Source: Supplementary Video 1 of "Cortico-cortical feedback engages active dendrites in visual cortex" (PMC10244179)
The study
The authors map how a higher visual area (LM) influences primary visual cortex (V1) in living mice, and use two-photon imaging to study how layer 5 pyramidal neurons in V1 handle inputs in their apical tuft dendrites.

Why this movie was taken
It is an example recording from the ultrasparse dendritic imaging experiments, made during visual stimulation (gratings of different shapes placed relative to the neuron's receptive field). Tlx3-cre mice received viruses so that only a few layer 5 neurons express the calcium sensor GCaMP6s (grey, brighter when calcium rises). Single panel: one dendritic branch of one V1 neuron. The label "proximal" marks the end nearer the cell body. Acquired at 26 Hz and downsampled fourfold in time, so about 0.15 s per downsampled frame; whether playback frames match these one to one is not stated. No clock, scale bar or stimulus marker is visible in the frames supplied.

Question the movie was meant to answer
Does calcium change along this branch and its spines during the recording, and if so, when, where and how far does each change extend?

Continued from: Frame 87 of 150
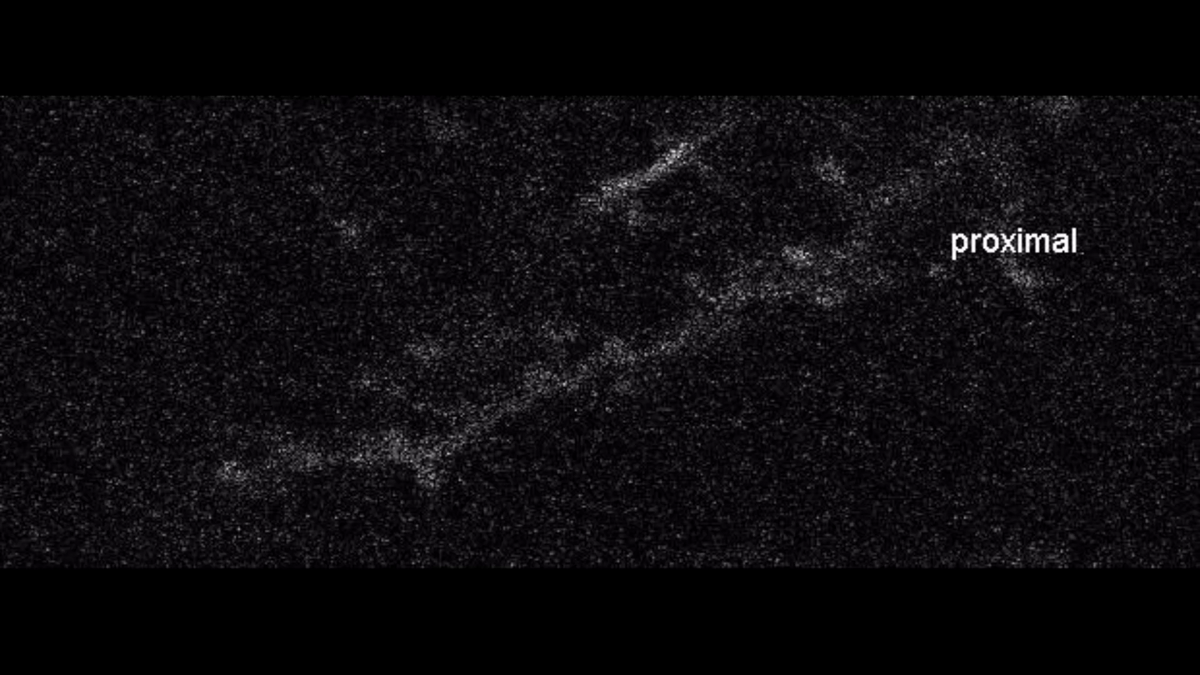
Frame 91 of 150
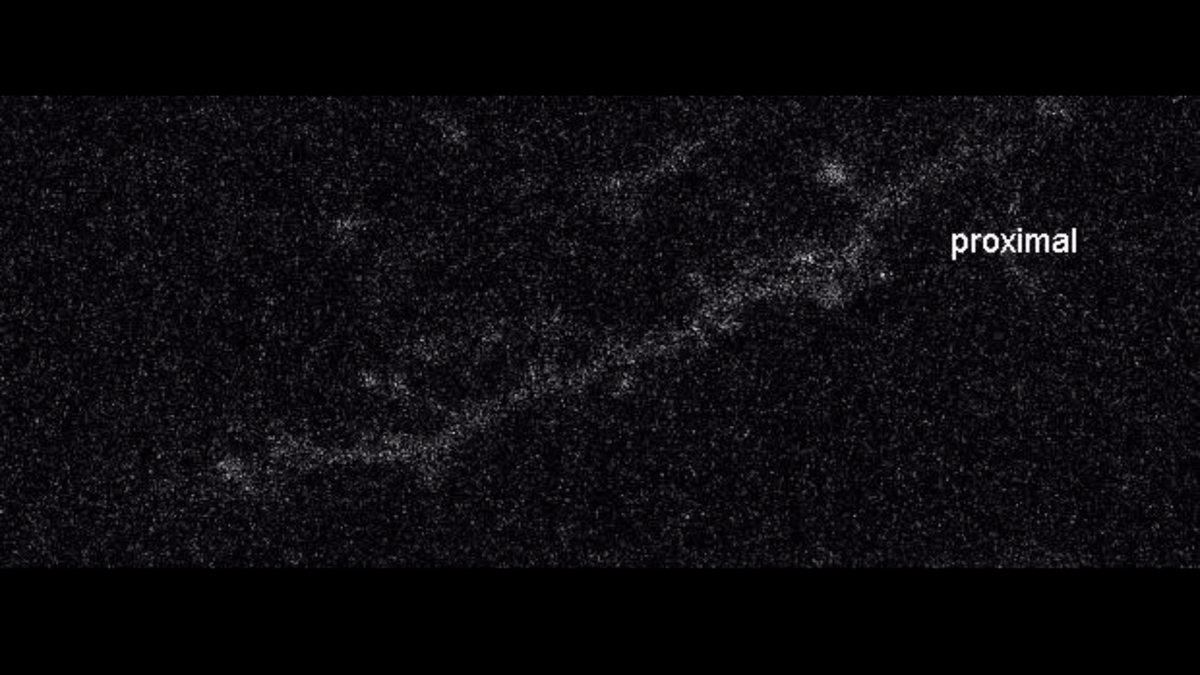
The separate process is losing its signal in the graded way expected when a calcium rise is being cleared. GCaMP6s there halves about every 0.3 s and is a faint trace by frame 91, about 0.9 s after its peak if playback matches the downsampled frames. That is fast for GCaMP6s, so calcium must leave this thin process quickly, and drift in focus may hasten the loss.

The branch itself settles back near rest, with no abrupt rise along its shaft. The distal head opposite the stub falls unevenly toward its resting level, and the mid-branch spine stays quiet.

The proximal spine's head brightens modestly, and in frames 89 and 90 its neck shows as a strand to the shaft; the shaft sharpens with it, so refocusing is enough to explain this. It is distinct from the unconnected spot near the proximal label. A thin strand seems to lead from the shaft toward the small heads beside the distal half, but those heads are doubtful spines of this branch: in the second recording they stay dim when its other spines fill with calcium.

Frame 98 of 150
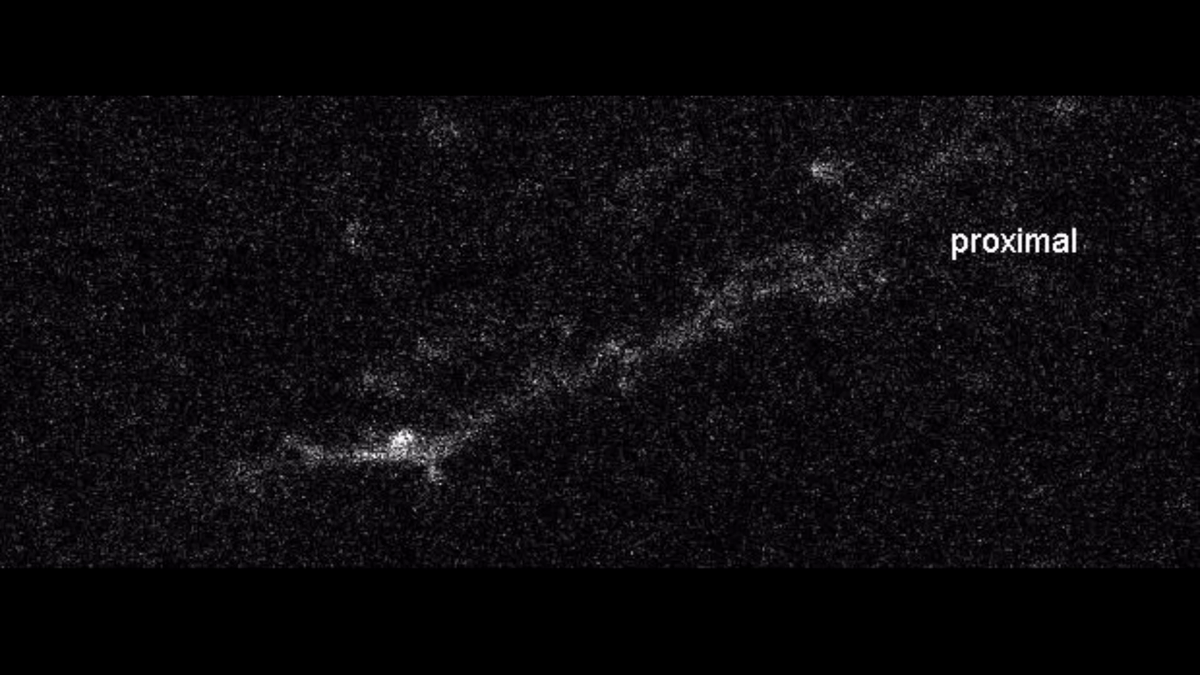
The distal spine head opposite the stub takes up calcium for a third time, and more strongly than before. It is at rest at frame 94, and GCaMP6s then climbs through frame 98 to about seven times its resting level, within about 0.6 s if playback matches the downsampled frames. It lies where the weaker signals of frames 69 and 77 to 85 arose, so this spine probably receives a repeatedly active input.

Here the signal reaches well into the shaft. The adjoining shaft brightens from frame 96, about one frame behind the head, and has roughly tripled by frame 98, mainly beneath the head and toward the distal end, while the proximal shaft shows no matching rise. Calcium or calcium-bound sensor may be leaking through a short, wide neck, or channels in the shaft may have opened locally; a branch-wide spike is unlikely. The stub begins to brighten at frame 98. The farthest distal end dims slightly, so focus may be changing too, but it could not give so large and progressive a rise. The mid-branch spine shows no comparable event.

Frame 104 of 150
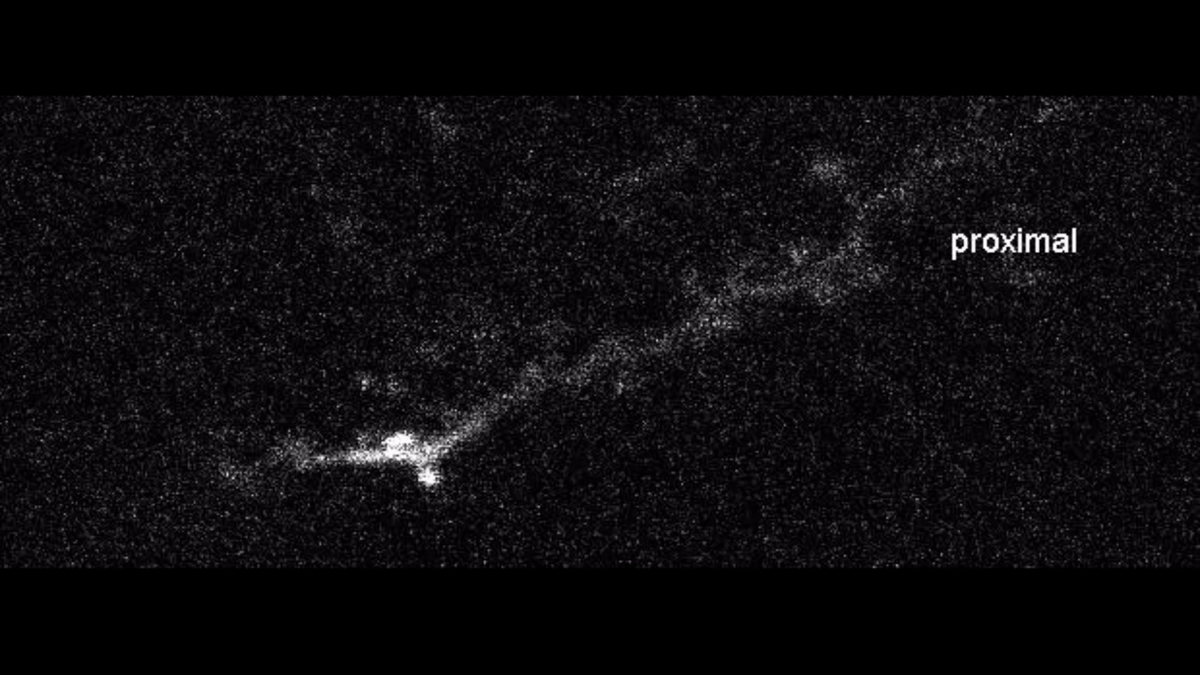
Calcium is now rising together in two neighbouring spines and the shaft between them, so activity has spread from one site to a short distal segment. It builds in two steps. The first head falls back through about frame 101, while the stub and the shaft hold at roughly three times their resting level. From frame 102 both heads and the shaft rise again together, and by frame 104 the stub, whose round head confirms it as a spine, has more than doubled again. This second step takes about 0.45 s if playback matches the downsampled frames, and takes the first head above its earlier peak.

The joint second rise suggests more than leak from one spine. Near-coincident inputs may have recruited NMDA receptors and voltage-gated channels in the shaft, perhaps as a local NMDA spike; calcium spilling from two active spines could also contribute. The shaft signal falls off in both directions and the proximal half does not brighten, arguing against a back-propagating action potential or a tuft-wide spike. Focus alone would hardly produce so large a local rise.

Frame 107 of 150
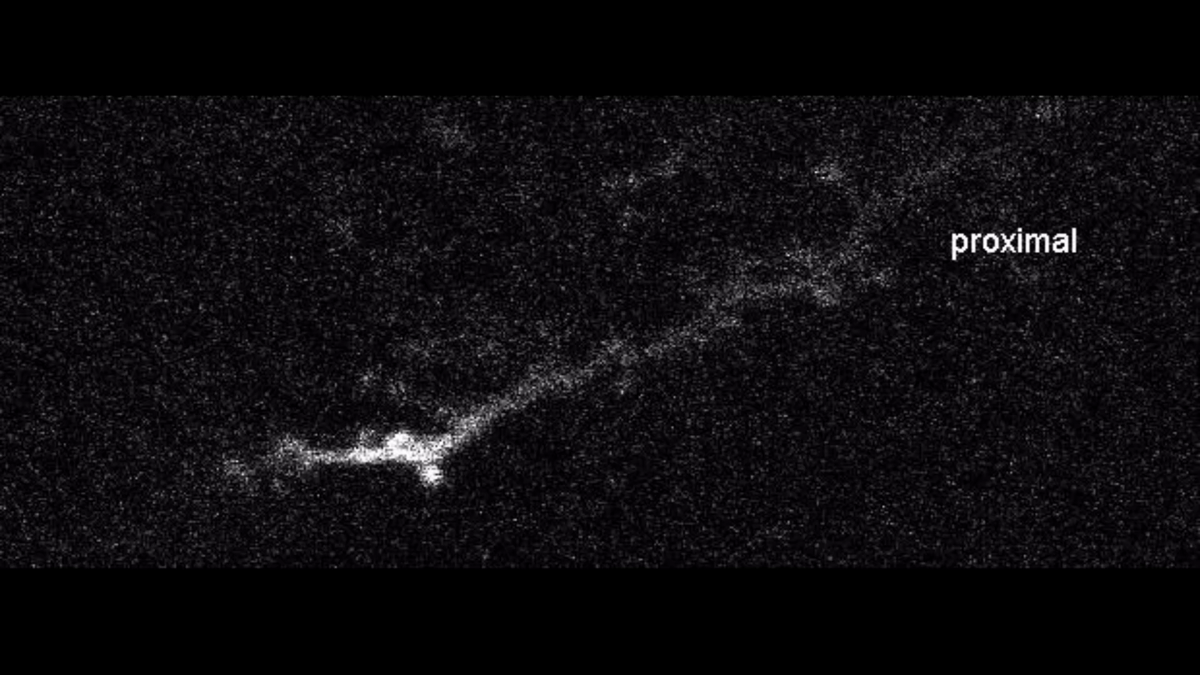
The calcium signal is spreading out along the distal segment while its sources stop growing. From frame 104 to 107 GCaMP6s in the shaft between and just beyond the two active spines becomes brighter and more even. Both heads level off after about frame 105. Away from the active segment the rise shrinks steeply: partway to the mid-branch spine it is about a third as large, and at that spine's base about an eighth. It also comes later there, by about 0.4 s if playback matches the downsampled frames.

A smaller, later rise with distance suits buffered calcium and calcium-bound sensor diffusing from the active segment, probably with some entry through shaft channels. The electrical event itself would be far briefer, so this spread does not show a slowly propagating spike. A small neighbouring head just distal to the first brightens too, peaking near frame 105; it may share the shaft's calcium or receive its own input. The proximal half stays flat, so the event remains a local one.

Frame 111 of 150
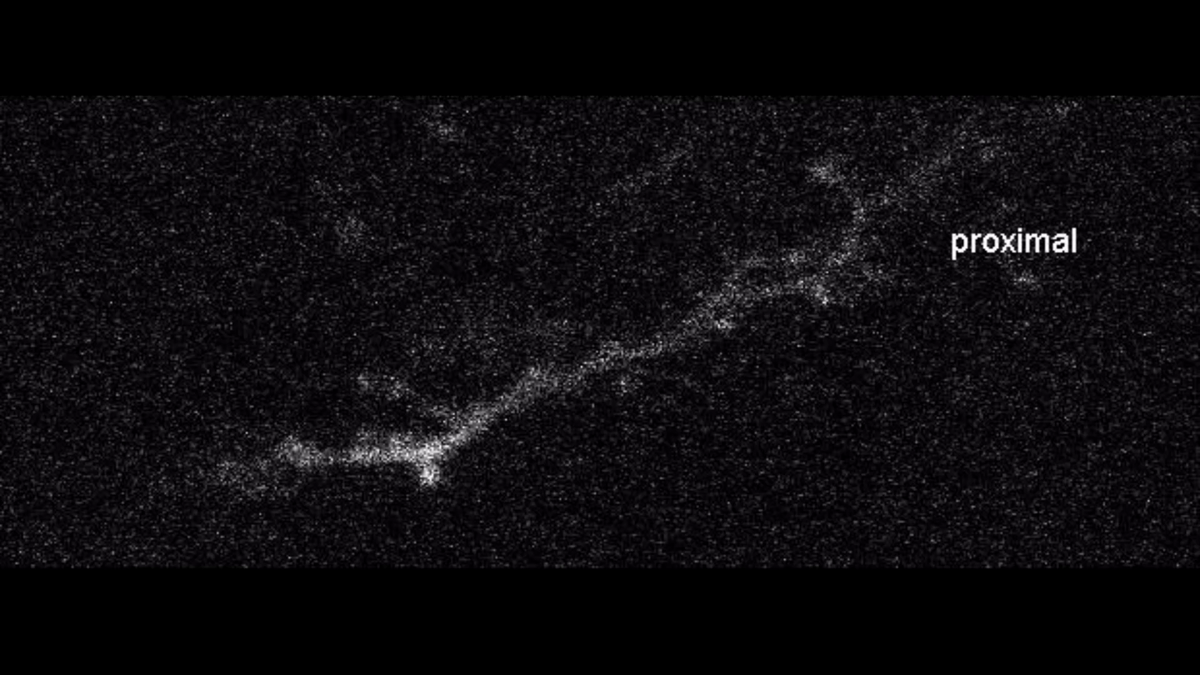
The distal segment is now clearing its calcium, with no sign of fresh input. From frame 108 to 111 GCaMP6s falls step by step in both spine heads and the shaft between them, over about half a second if playback matches the downsampled frames. The first head sinks to the level of the shaft, while the stub's head remains among the brightest points and its neck shows more clearly. Pumps and exchangers are probably removing calcium as the sensor unbinds it. Calcium and bound sensor also probably dilute along the shaft, which may be why the first head fades sooner than the mid-branch spine did.

Dilution is visible: the shaft between the stub and the mid-branch spine peaks only at about frame 108, and the shaft at that spine's base stays at nearly twice its resting level while the source falls. Beyond it the rise is lost in the noise. The proximal shaft looks only modestly clearer, together with the strand to the proximal spine, which suits refocusing. The event therefore appears to end without invading the proximal half.

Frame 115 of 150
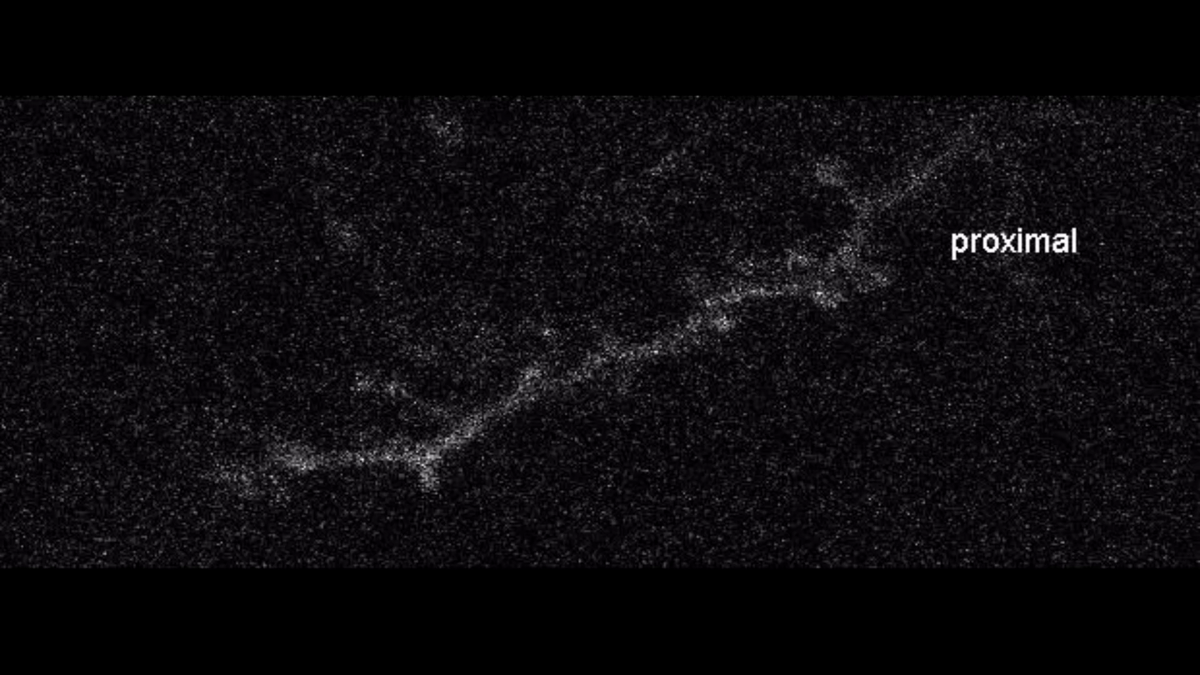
The distal segment has nearly finished clearing its calcium, and neither spine shows a new input. GCaMP6s in the stub's head still stands out from the shaft through about frame 113, then approaches shaft level by frame 115. The shaft between the two spines dims alongside it, and the first head no longer stands out. From the peak near frames 104 to 107, the loss takes roughly 1.2 to 1.6 s if playback matches the downsampled frames, a pace set by calcium removal together with slow unbinding from the sensor. The stub outlasting the first head may mean that its neck slowed calcium loss into the shaft.

The weaker signal that had reached the base of the mid-branch spine falls too, so the spread stops about there. On the proximal half, one small spine roughly doubles between frames 109 and 114 while the shaft beside it stays steady; it also brightened at frames 74 to 77. This may be a weak input of its own, although focus cannot be excluded. No delayed rise fills the proximal shaft, which supports a local event.

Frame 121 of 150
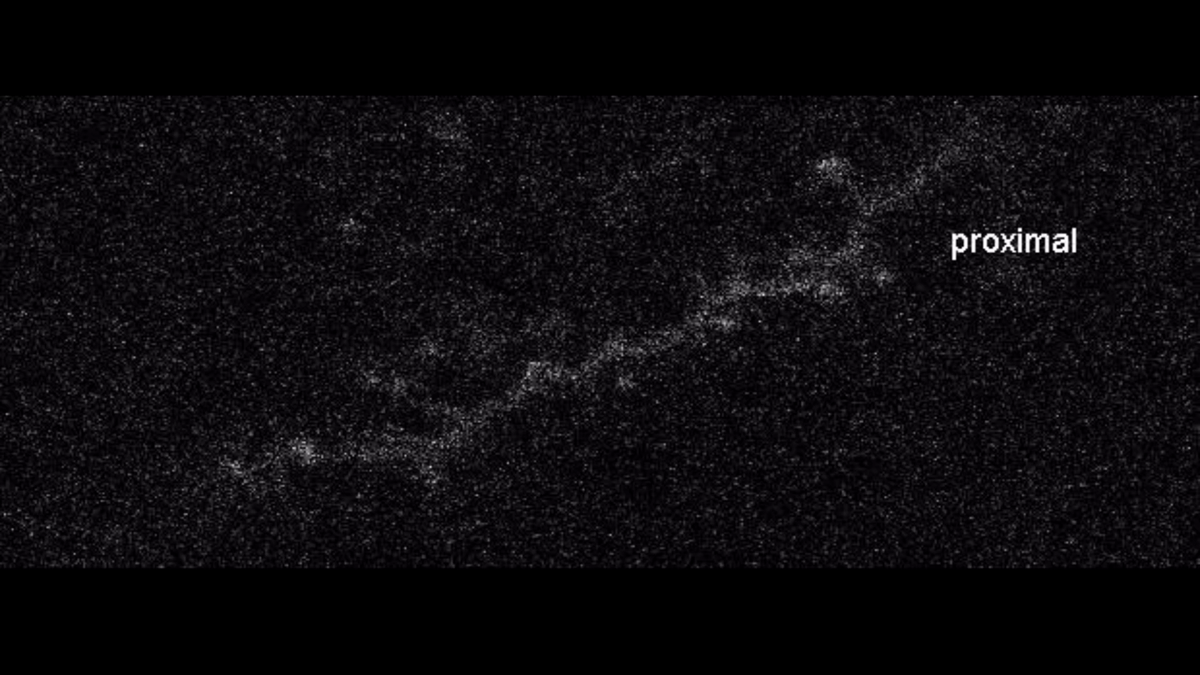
The distal segment has lost nearly all its visible calcium load and the branch is back near rest. GCaMP6s in the stub and adjoining shaft is still distinct at frame 116, then sinks to a faint trace by frame 121, with no renewed rise. A patch of shaft nearer the tip lingers longest and is still modestly bright at frame 121.

The compartments cleared at different paces, if playback matches the downsampled frames. The first head lost half its signal in about 0.35 s and the shaft in about 0.5 s, while the stub took about 0.7 s, close to the 0.8 s of the mid-branch spine after its second load. Faster loss where a head opens onto the shaft supports dilution along the dendrite adding to extrusion, whereas a narrower neck would hold calcium in the stub and in the mid-branch spine. Slow sensor unbinding limits how closely these times report the calcium itself.

The proximal spine's head looks slightly brighter by frames 120 and 121, and a small mid-branch head comes and goes; both changes are close to the flicker between frames. No delayed event follows in the proximal half.

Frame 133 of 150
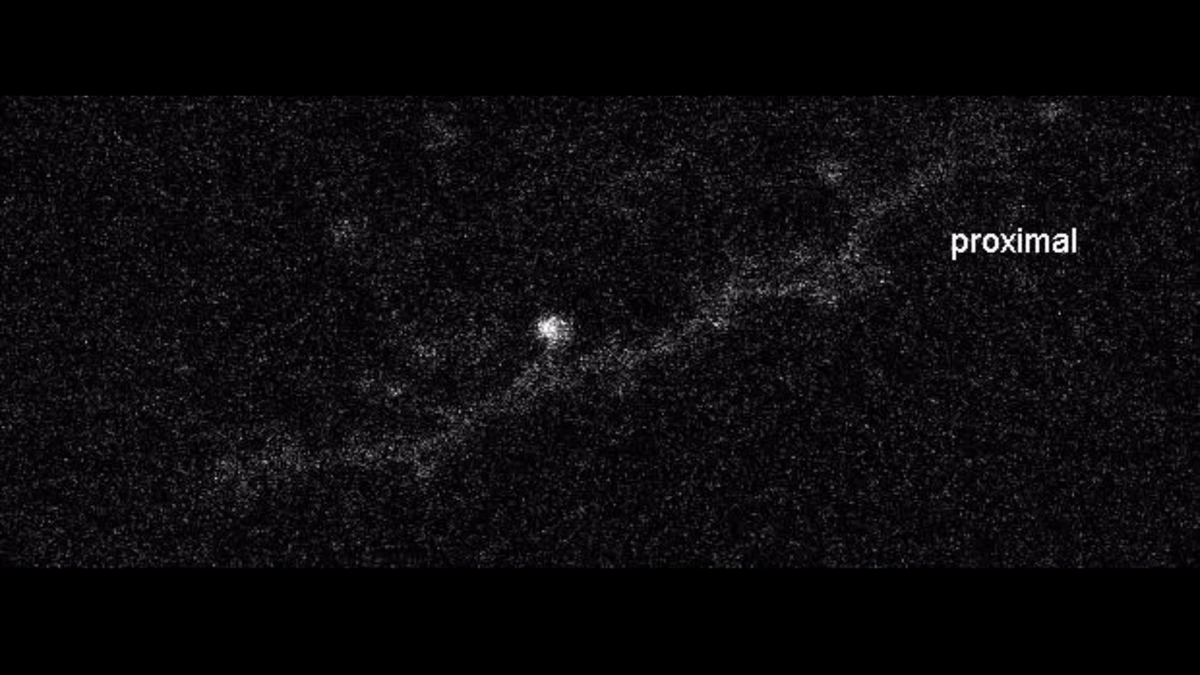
The mid-branch spine has taken up calcium again, apparently the same one that was activated twice early in the recording, while its parent branch stays near rest. After a quiet stretch of about 1.5 s, its head is only a faint haze at frame 131. By frame 133 GCaMP6s there far outshines everything else, a rise of at most about 0.3 s if playback matches the downsampled frames. A slight focus change blurs the shaft, but could hardly produce so large an increase in one head.

The neck is faintly visible, yet the shaft below it and the two recently active distal spines do not brighten. This argues against a back-propagating action potential or dendritic spike. Renewed glutamate release onto this spine, opening NMDA receptors, is the likely cause. Its return some 16 s after the earlier pair suggests a recurrently active input; whether a grating drove it cannot be told.

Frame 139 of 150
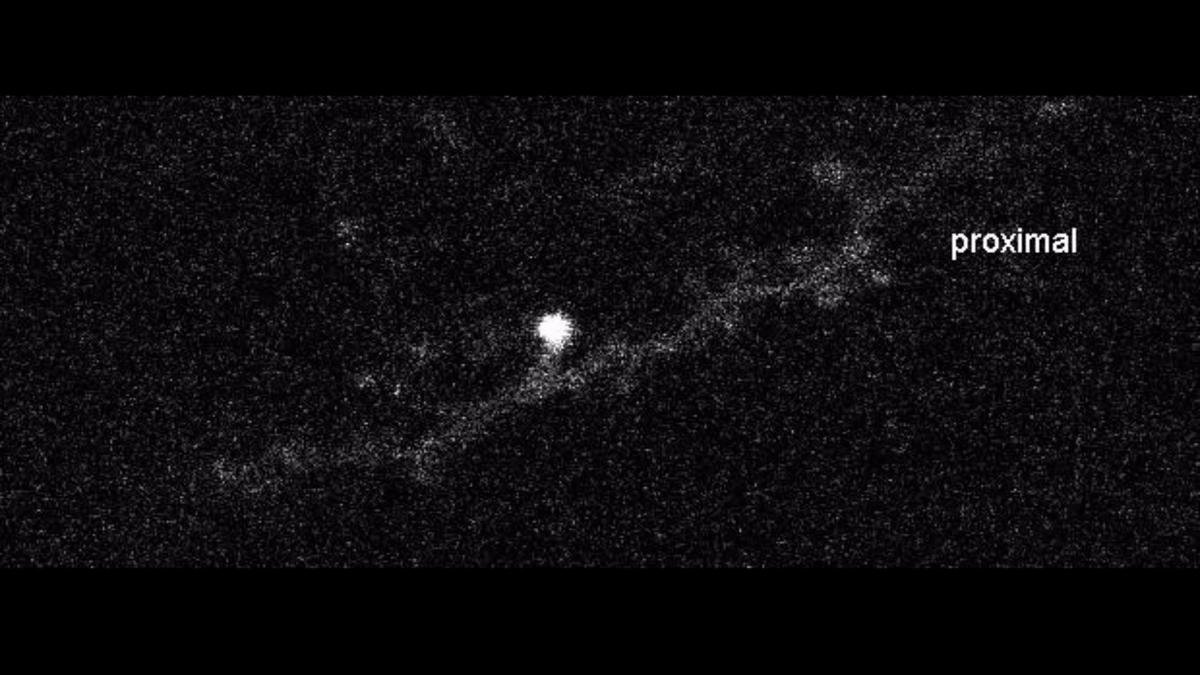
The mid-branch spine is still accumulating calcium, so the jump in the previous note was only the start of its rise. GCaMP6s in the head climbs from frame 133 to near the display ceiling at about frame 137 and stays there through frame 139, about 0.9 s in all if playback matches the downsampled frames. GCaMP6s binds calcium slowly, but so long a climb probably reflects several closely spaced glutamate releases rather than one; saturation may hide any further growth.

The neck now shows as a continuous link to the shaft, whose base doubles, while tissue equally far from the head but off the shaft stays dark. Calcium or calcium-bound sensor is probably leaking through, as during the first two loads. The signal fades within about two head widths, and the two distal spines do not join in.

The proximal spine's head also doubles between frames 134 and 137 and is nearly back by frame 139, while its neighbouring shaft hardly changes. A brief calcium entry there is likelier than refocusing, though the fall is quick for GCaMP6s. At frame 139 the shaft near the base of that spine starts to brighten; whether this is calcium depends on whether it lasts.

